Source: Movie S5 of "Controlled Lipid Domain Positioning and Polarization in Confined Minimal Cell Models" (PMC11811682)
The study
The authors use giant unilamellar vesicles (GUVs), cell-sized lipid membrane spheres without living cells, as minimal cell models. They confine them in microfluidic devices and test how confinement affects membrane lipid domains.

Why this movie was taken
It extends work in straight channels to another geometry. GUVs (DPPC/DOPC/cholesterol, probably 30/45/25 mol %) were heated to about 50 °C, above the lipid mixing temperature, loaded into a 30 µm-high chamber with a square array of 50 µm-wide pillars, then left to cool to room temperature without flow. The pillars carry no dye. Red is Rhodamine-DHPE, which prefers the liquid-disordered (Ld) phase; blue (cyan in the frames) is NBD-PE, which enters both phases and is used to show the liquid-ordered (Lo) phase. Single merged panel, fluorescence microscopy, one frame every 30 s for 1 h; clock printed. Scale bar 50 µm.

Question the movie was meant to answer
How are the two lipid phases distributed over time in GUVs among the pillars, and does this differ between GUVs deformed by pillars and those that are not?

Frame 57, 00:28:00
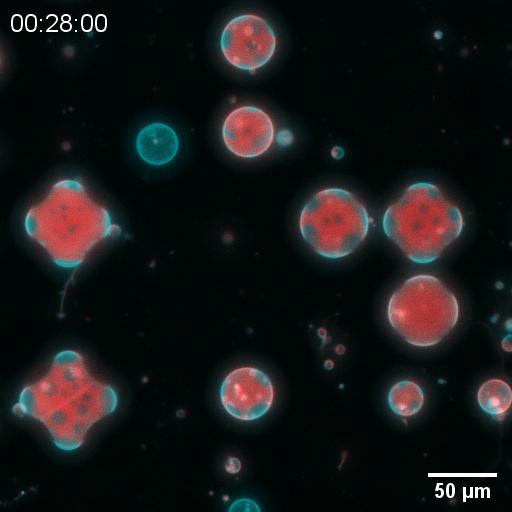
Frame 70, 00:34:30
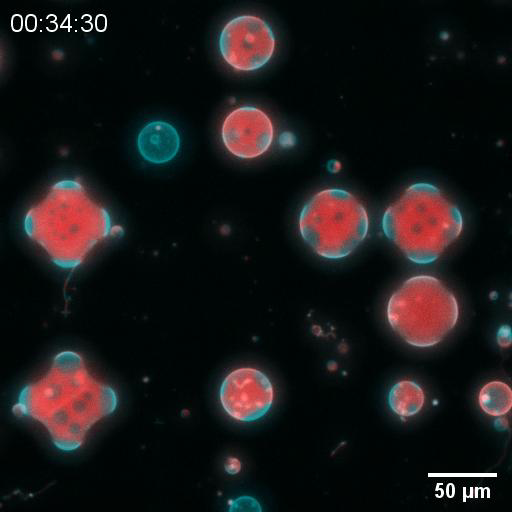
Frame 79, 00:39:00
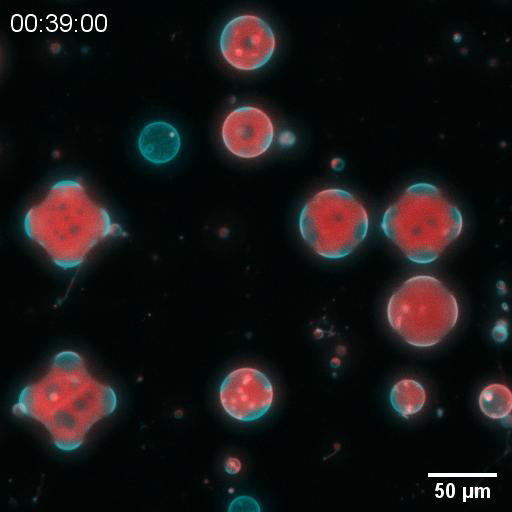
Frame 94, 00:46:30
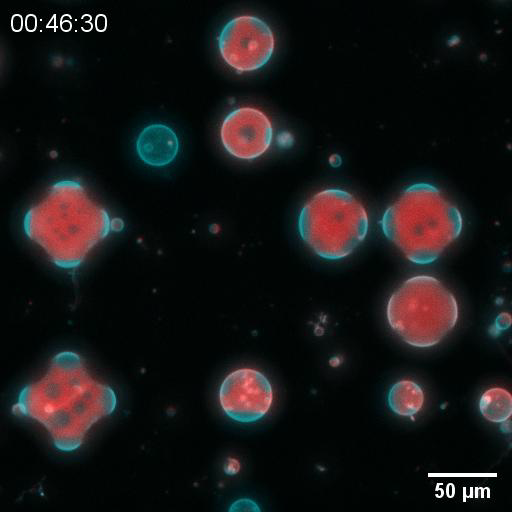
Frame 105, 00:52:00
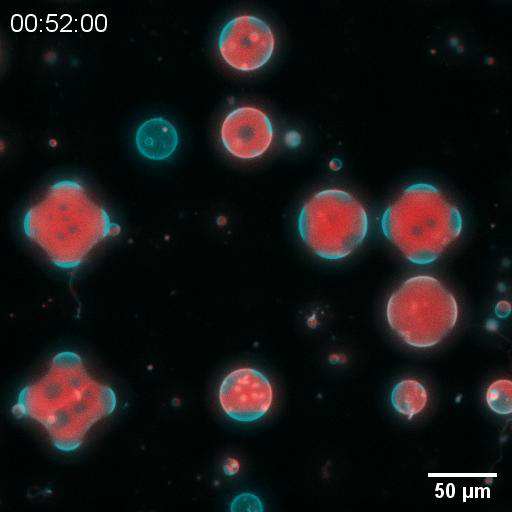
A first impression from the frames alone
Lobe caps appear to close in a separate second step, one lobe at a time. A rhodamine-poor patch first sits in the lobe while the tip keeps a rhodamine-bright rim. Later the rim loses rhodamine and the inner border straightens, at different times in different lobes of the same vesicle. I infer a change in connectivity: Lo patches on the ceiling and floor faces are first separated by an Ld belt along the side wall, then join when that belt breaks. The closed cap often looks narrower, as expected if the same Lo area now also covers the side wall. A short, sudden step would indicate a barrier to crossing the tightly curved edge.

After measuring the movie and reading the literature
Lipid caps in vesicle lobes snap shut separately
In three artificial vesicles squeezed between pillars, the fluid-membrane rim at the tip of a lobe dims first, and the ordered-membrane patch inside it later changes into a straight-edged cap, mostly within one 30-second frame and mostly at different times in different lobes.

What could not be tested comes first: there is no depth information, so whether patches lie on upper and lower faces is inferred, and no barrier to joining them was measured.

A vesicle squeezed between four pillars bulges into the gaps, and on cooling its minority ordered (Lo) lipid gathers there. The first reader proposed a patch inside a bright disordered (Ld) rim, then a separate closure, lobe by lobe. This is visible in the movie and in its red-only copy. I dated closures in 11 lobes of three vesicles, from frame 48 to frame 110 or 116. Nine have their own frame; two lobes of one vesicle share one.

In 10 of 11 lobes the patch's inner border moved outward, by 2.6-4.3 px in a single frame in eight; a Lo-free neighbour never exceeded 0.46 px. In 7 of 11 this was the largest jump within 20 frames; in the other four, earlier or later rearrangements were as large. Vesicle dye is conserved at all 11 events to within 2.5%. NBD sharpness fell 5-7% at six of them, so slight focus change is not excluded, though it cannot produce a border jump in one lobe and not in the neighbour.

The first reader's order of events needs changing. The tip was already near its final red level before closure in 10 of 11 lobes. That earlier loss was partly slow and partly in one-frame drops of up to 0.37. In two lobes a large rim drop came about 50 frames before the border straightened. So rim loss and closure are separate, and there are intermediate states.

The two-face topology has moderate support: 9 of 11 patches were as dark before closure (0.26-0.42) as closed caps, darker than body domains of 0.44-0.62. Against it, two interiors were 0.65, one lobe merged side by side, two ended grey, and three lobes did not brighten as the cap narrowed. Different lobes may follow different routes.

One tip of one straight-channel vesicle shows a similar step, with patches side by side. The paper already describes corner domains fusing into one pole by line energy and shows pillar endpoints; scaffolded vesicles hold Ld at edges and show hindered coalescence. New, in what I found, are the per-lobe timing and the rim loss before an abrupt closure. It is best read as ordinary domain coalescence in confinement, measured more closely.

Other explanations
1) Sideways coalescence of neighbouring patches within the lobe, as at the S4 tip. Right for 1 of 11 lobes; does not readily explain one two-face-dark patch wrapped by a rim. As main mechanism: 18%.
2) A one-face patch spilling over the edge to the end wall. Fits the 0.65 interiors, the grey end states and the early rim loss in pair down/left. As main mechanism: 14%.
3) Focus, stage, bleaching or display. Against: red conserved at 11 of 11 events, Lo-free neighbour still. For: 5-7% NBD sharpness loss at 6 of 11 and wandering neighbour sharpness. About 3%.
4) Only slow continuous loss (first reader's refuter): true of part of the rim fall, false of border position in most lobes.
5) Vesicle-wide trigger: two lobes together at 76>77 and two rim drops together at 55>56, but nine of 11 closures have their own frame; not tested statistically. About 5%.

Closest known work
PMC11811682 (source, opened): same vesicles, corner patches fusing into one pole per free region, driven by line energy. Left as new: lobe-by-lobe timing, rim loss preceding closure, and the abrupt border straightening in the pillar array.
PMC7474073 (opened, selected passages): lipid vesicles on colloidal scaffolds; softer Ld lies along curved edges and uneven curvature competes with line tension so as to hinder coalescence. Differs: supported membranes, static pictures, no closure followed in time.
PMC10784401, PMC10214452, PMC12499385: search openings only, not opened. Ref. 17 of the source (single compressed vesicle) was not read.

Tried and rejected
Tip-intensity step detection found earlier rim drops, not the visible closures. Mean frame-to-frame change per lobe caught only some closures. Automatic rim-prominence calls gave several candidates per lobe, so dates are by eye, then tested. My first draft said upper-star ratios were uninformative through clipping; a check shows no clipping there, so they count against local brightening. It also counted 8 of 11 dark interiors (it is 9) and called rim loss gradual (it is partly stepwise). Synchrony is left as anecdote. The pair's left-hand vesicle and small vesicles were not dated.

